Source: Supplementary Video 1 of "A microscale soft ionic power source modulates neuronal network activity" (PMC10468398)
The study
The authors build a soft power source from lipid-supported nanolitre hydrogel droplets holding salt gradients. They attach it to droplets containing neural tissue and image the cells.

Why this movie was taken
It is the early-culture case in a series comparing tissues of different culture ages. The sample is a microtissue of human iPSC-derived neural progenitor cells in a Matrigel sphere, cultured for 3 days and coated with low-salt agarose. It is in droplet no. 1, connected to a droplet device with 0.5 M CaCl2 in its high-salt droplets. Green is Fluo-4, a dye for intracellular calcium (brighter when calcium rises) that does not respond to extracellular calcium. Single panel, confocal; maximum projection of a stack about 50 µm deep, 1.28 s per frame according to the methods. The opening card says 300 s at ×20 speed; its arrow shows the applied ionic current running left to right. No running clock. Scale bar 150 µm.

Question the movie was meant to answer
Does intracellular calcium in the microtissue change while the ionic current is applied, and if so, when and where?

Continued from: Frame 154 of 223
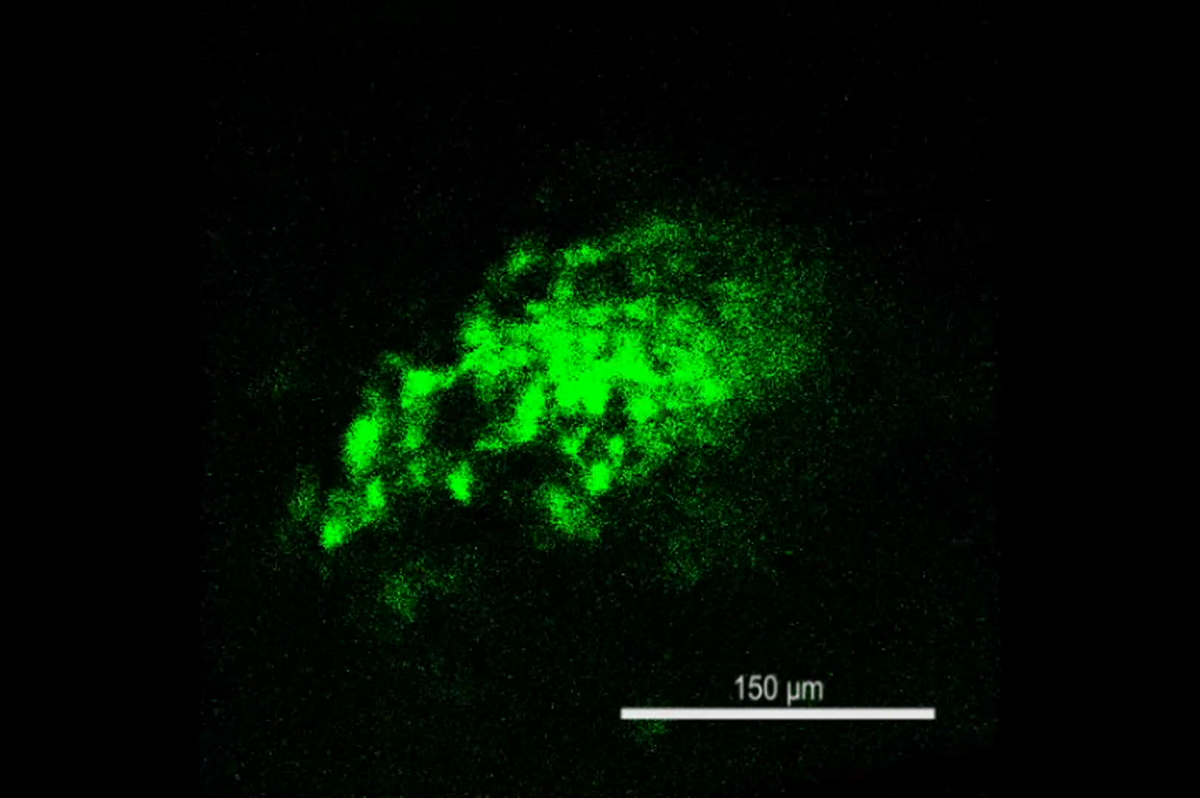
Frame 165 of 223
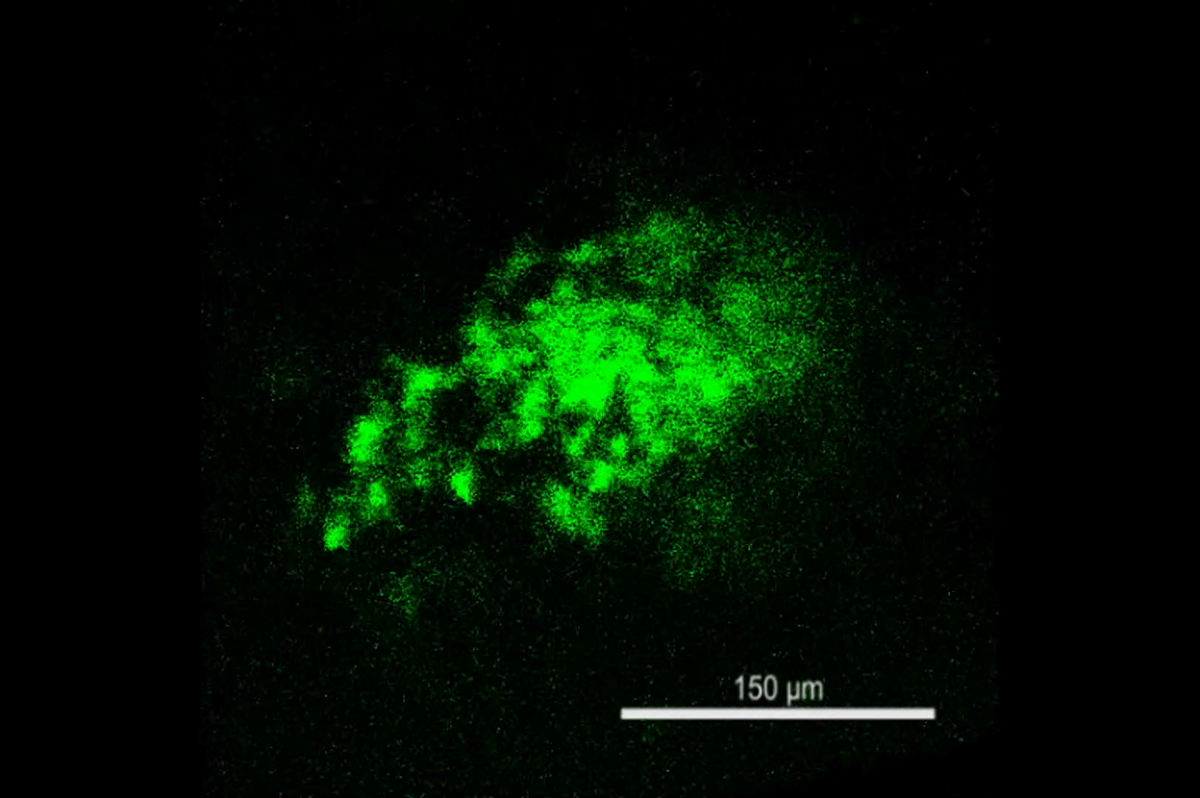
The tissue is passing its overall peak: calcium-dependent signal falls on the upstream side of the core, while the downstream progenitor cells still gain. Over about 18 s, the core's brightest, merged area shrinks by about a tenth, all of it upstream. Patches along its upper upstream edge and the elongated upstream patch keep fading. Cells near the downstream end and on the lower downstream side strengthen by about a quarter, and the patch at the lower edge fills out.

The decline therefore seems to follow the same upstream-to-downstream order as the rise, as expected if each cell runs a similar slow transient after a staggered start. It is not a simple return to rest, though: the far-upstream cluster is now at only about half its starting brightness. Either its calcium was raised from the outset and has dropped further, or the cells have lost dye, through leaky membranes, or left the imaged depth. Uniform bleaching could add to the dimming but not to the downstream gains. The upstream cells shift less than 1 µm and the rest still less, so sideways movement does not explain this.

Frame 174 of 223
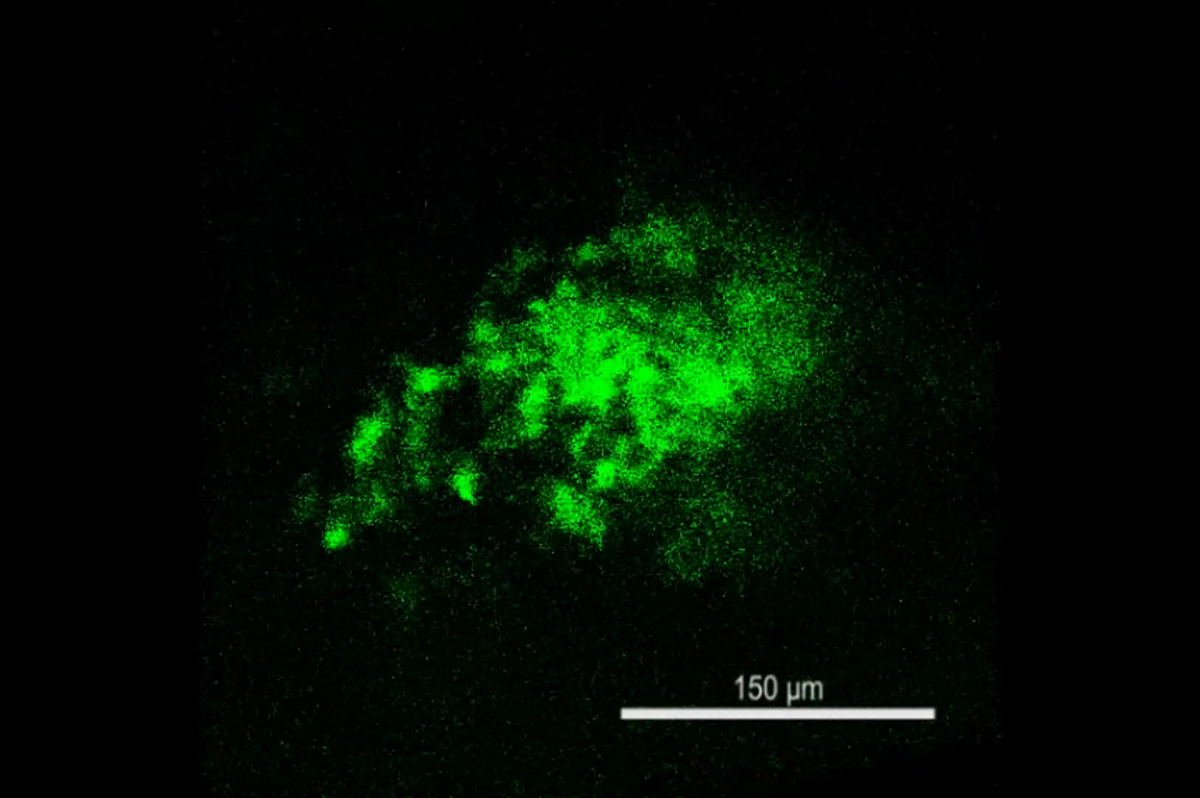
The decline is spreading into the core, while calcium on the downstream side holds or still edges up. Over about 15 s, progenitor cells in the core and along its upper upstream edge dim gradually, so the merged area starts to break back into separate patches. A small patch near the far-upstream cluster loses about a third of its signal. Meanwhile, cells just downstream of the core become the brightest part of that side, and the patch at the lower edge levels off.

The active zone has therefore moved about 60 µm downstream of the core's centre, which continues the staggered sequence. Several compact upstream cells stay bright, so neighbours differ: some may have weaker pumps, continued entry, damage, or simply membranes that still hold their dye.

On the lower downstream side, cells that were almost dark have roughly doubled their signal over the past half minute or so and are still rising, so the front is reaching them too. A faint ring about 20 µm across lies within this haze, possibly the cytoplasm of one or more cells around a dimmer interior. The ring shape itself could come from a small focus change, but the regional rise fits the sequence.

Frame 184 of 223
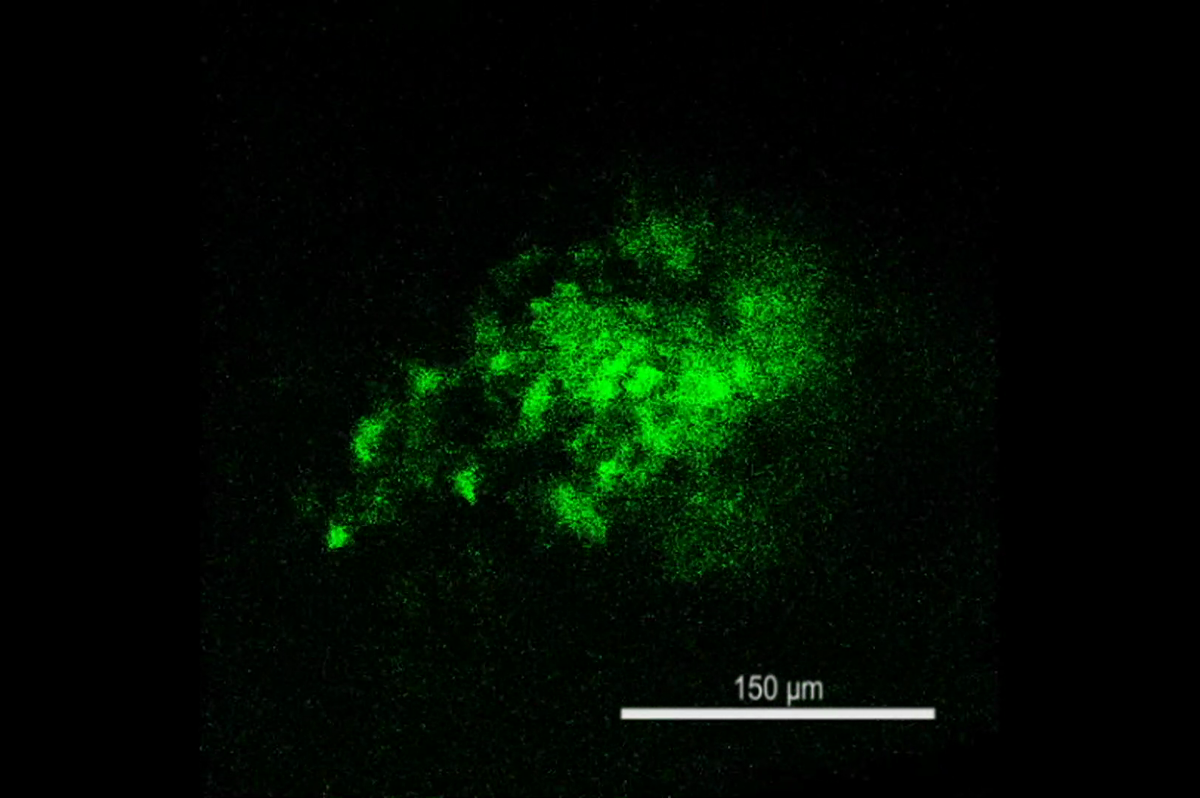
The decline is now catching up in the upstream cells that had stayed bright, while the most downstream cells hold or still gain. Over about 16 s, the compact and elongated upstream patches lose about a tenth to a third, and a faint isolated patch below them fades almost into the background. The core dims by about an eighth overall, and by nearly a third on its upstream side. Cells just downstream of it lose little, while the patches at the upper and lower edges, which rose late, begin to fade.

Late fading of the compact cells suggests slower pumping or longer-lasting entry in some of them, but it does not make damage less likely. The isolated patch and the far-upstream cluster are now at about a quarter of their starting brightness, well below a return to rest. Calcium overload followed by leak of dye through failing membranes would fit, though loss of focus or bleaching could add. Uniform bleaching would not spare the downstream cells.

The ring on the lower downstream side blurs into diffuse signal that is still brightening. Cells there are probably taking in or releasing calcium, although the haze is too diffuse to resolve one cell's event.

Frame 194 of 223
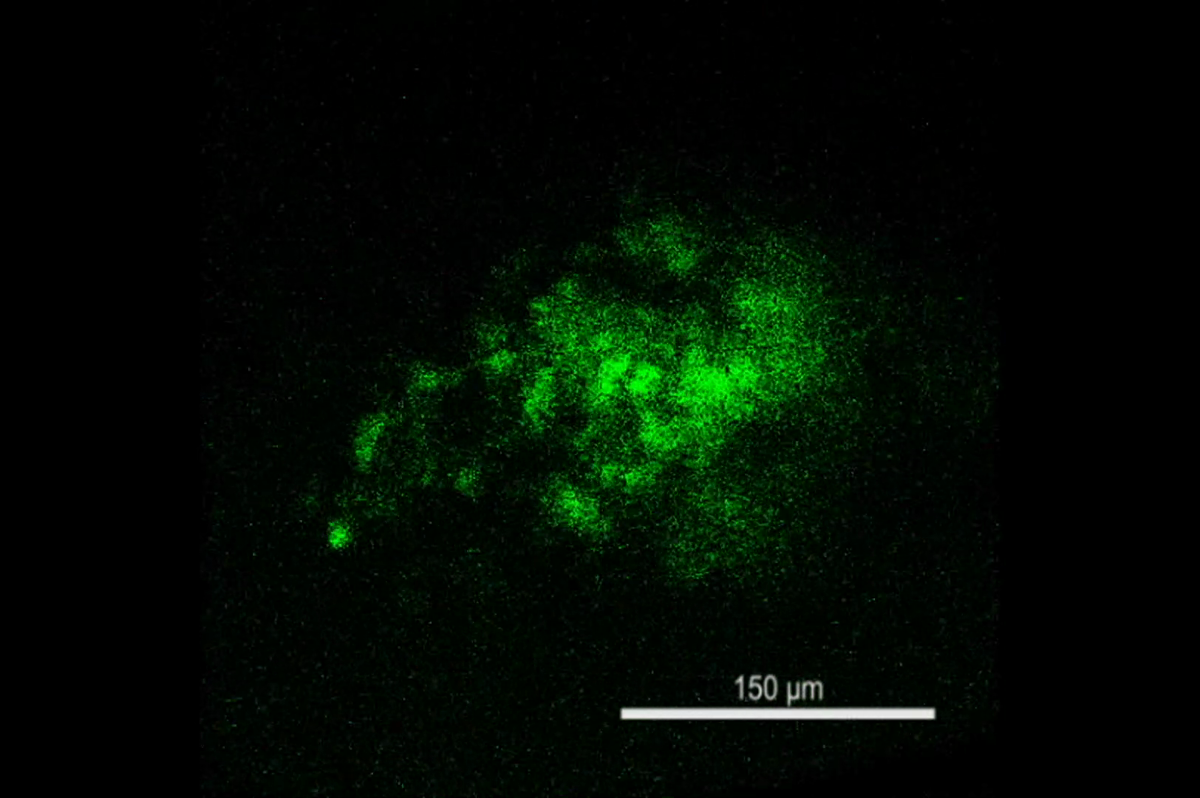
The decline now dominates the upstream half and much of the core, leaving only the downstream side near its raised level. Over about 16 s, the compact cell between the upstream group and the lower-edge patch loses more than half its signal, having held bright for well over half a minute, and the elongated upstream patch falls to about its starting level. In the core, the diffuse signal on its upstream side thins, so two bright spots about 10 to 15 µm across, probably single cells, stand out because they have kept more of their signal than their neighbours.

The compact cell's fall is faster than its rise. Pumps could do this once entry stops, but sudden dye loss through a failing membrane would look the same.

The lower-edge patch keeps fading, so it too behaves as a slow transient. Cells just downstream of the core lose only a few per cent, and the lower downstream haze has levelled off, with a slight further gain only at the downstream end.

One compact cell at the far upstream edge fades only about a tenth and is still brighter than at the start. Sustained entry, weak pumping or better dye retention could explain it.

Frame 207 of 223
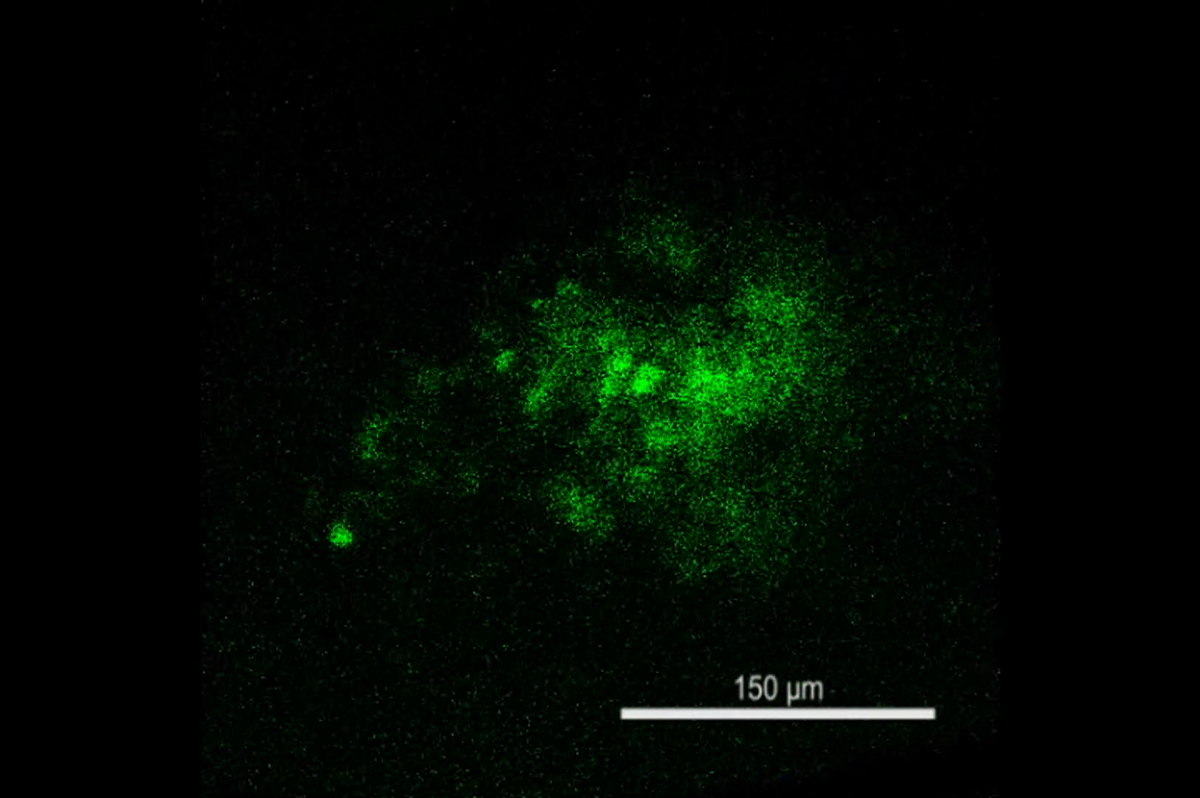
The decline now extends to the downstream side, the last region to have stayed raised. Over about 21 s, progenitor cells just downstream of the core lose about a fifth of their signal and much of their brightest, merged area. The upper and lower-edge patches fade too, and the elongated upstream patch thins to a faint curved outline. The lower downstream haze holds somewhat better. The fall has thus broadly followed the order of the rise, consistent with a slow transient in each region.

Most upstream patches are now at about half their starting brightness or less, whereas downstream cells are still well above theirs. If pumps alone had ended the transient, cells should settle near their starting level, so dye loss, bleaching or movement out of focus probably adds to the upstream dimming. The current may also be weakening as the droplets' salt gradients run down. None of these acting evenly explains why upstream cells fell while downstream cells were still rising.

One of the two bright core spots stays compact while its neighbour dims by about a quarter, and the far-upstream cell barely fades. Such persistence argues against uniform bleaching or defocus as the whole cause, and suggests continued entry, poor clearance or better dye retention in these few cells.

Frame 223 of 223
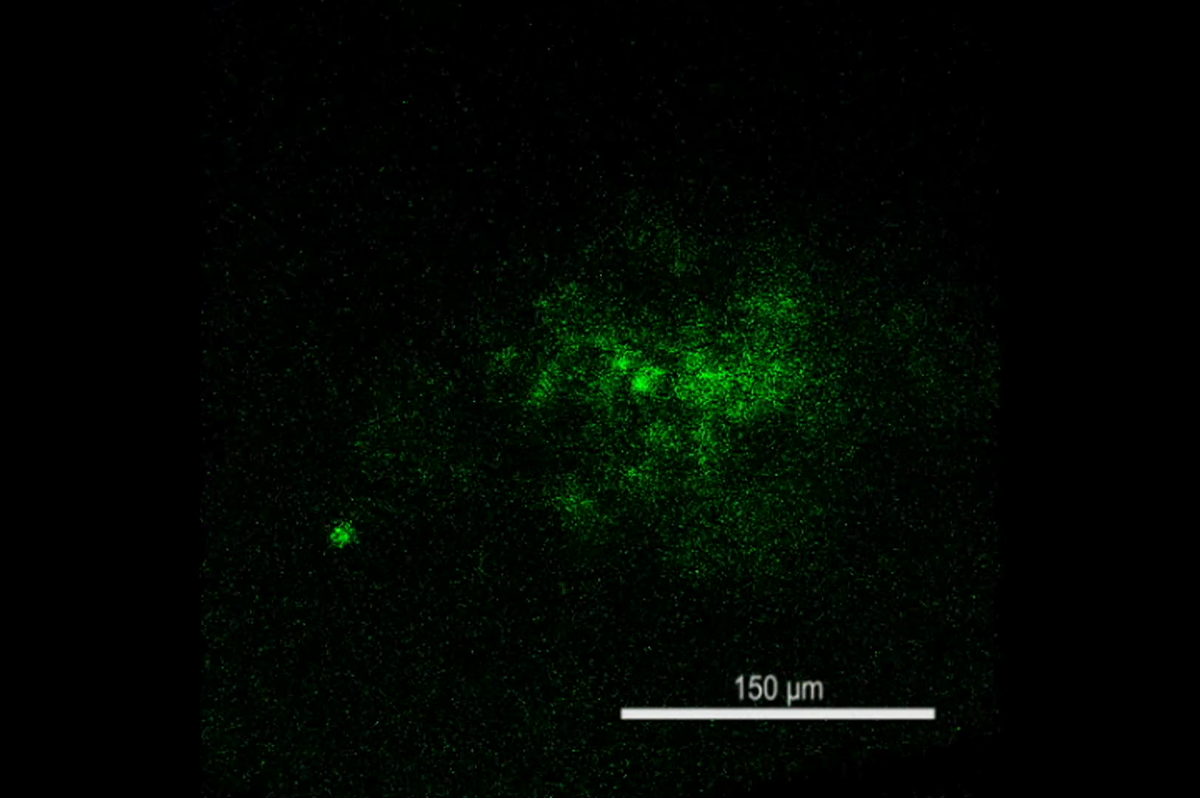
The progenitor tissue ends the movie still dimming, and the decline is now tissue-wide. Over about 26 s, cells just downstream of the core lose much of their merged signal. The upper and lower-edge patches become faint, the elongated upstream patch all but disappears, and the lower downstream haze thins too. The far-upstream cell and the two core spots also dim while remaining visible.

The tissue does not settle evenly back to rest. Most upstream cells end at about a fifth to a third of their starting brightness, the core near or below its start, and the downstream side still at about twice its start. Pumps outpacing reduced entry or release could end the transient, but a fall so far below the start suggests that many upstream cells have lost dye, perhaps after calcium overload or osmotic damage. Bleaching or loss of focus could contribute. The lone far-upstream cell stays compact and slightly above its starting level among faded neighbours, so neither acting evenly is enough.

Overall, Fluo-4 reports a broad calcium rise that crosses this young tissue from upstream to downstream at about 3 µm/s, as one slow transient without repeated firing. The order favours spread along the current, but without a marked onset or a current-free comparison, this movie alone cannot prove the current caused it.

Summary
Progenitor cells hold cytosolic calcium low with pumps and stores, and Fluo-4 brightens when entry or release outpaces clearance. Times here run from the first cell view (frame 39) at about 1.6 s per frame, which makes the 185 cell frames fill the card's 300 s; at 1.28 s they would span only 237 s and every time would be about a fifth shorter. The tissue stayed near its starting level for about 45 s, and by about 90 s (frame 95) a few scattered cells had begun a slow rise. By about 130 s (frame 118) the upstream cells were clearly raised. The core rose fastest at about 145–170 s (frames 129–144), when the first upstream cluster was already falling. Downstream cells rose most from about 170 s and were highest until about 235–250 s (frames 154–194). By about 300 s (frame 223) all regions were dimming.

Each region therefore ran roughly one slow transient, and together they formed a broad front moving along the current at about 3 µm/s over some 280 µm, without repeated firing. That is slower than astrocyte calcium waves, about 9–23 µm/s (PMC5640625). Calcium carried by the current, diffusing ions or ATP, neighbour signalling or graded cell thresholds could each produce this order. The movie does not distinguish them.

Most upstream cells ended at a fifth to a third of their starting brightness, while downstream cells stayed at about twice theirs. The fall is therefore not simply recovery to rest. Dye loss from damaged or leaky cells is a serious alternative to pumping.

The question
Yes for the change, not for its cause. Intracellular calcium very probably rose in this 3-day tissue during the labelled stimulation: upstream cells by frames 95–118, core mainly by 129–144 and downstream side at 144–184. Upstream cells fell while downstream cells still rose, which neither even bleaching nor a uniform gain in brightness explains, although a tilt or depth change could contribute. The day-17 companion tissue brightened and stayed bright through its own 300 s, so imaging need not dim the dye, if the exposure was similar. How much of the late fall is calcium clearance is uncertain. The movie cannot show that the current caused the rise, because onset is unmarked and it contains no unstimulated period, reversed current or current-free control.

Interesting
1. One far-upstream cell stays compact and slightly above its starting brightness in frame 223, and two core spots also stay visible, after most neighbours near the first have faded far below their start. The faded cells may have lost dye after calcium overload, or the survivors may have prolonged entry or weak clearance. I am confident of the difference but not the cause. A ratiometric calcium dye with a viability stain, and adding ionophore at the end to test for remaining dye, would separate these.

2. Three separate patches, each probably one or a few cells, lie beside the tissue, level with its core and downstream half. The most downstream is bright early and gone by about frame 118–138. A small one brightens by about frame 105 and is gone by 138. The third peaks at about frame 138 and is gone by 174. Tissue cells level with them peak later, so position along the current is not the only factor. Exposure to the surrounding medium or lack of tissue contact might matter. Confidence in the timing is fair, but two are partly hidden by the scale bar and its label, and all may have left the imaged depth. Isolated cells alongside tissue, with gap-junction or purinergic block, would test this.

3. The tissue shortens along the current: upstream cells move about 9 µm downstream between frames 42 and 220, the core about 4–5 µm and the downstream side about 2 µm. The movement is under way before the main calcium rise. Because it differs by region, stage drift alone cannot explain it. Osmotic shrinkage, gel deformation or cell contraction could. I am fairly sure of the movement but not its origin. Beads in the Matrigel, a salt change without current and reversed current would separate these.

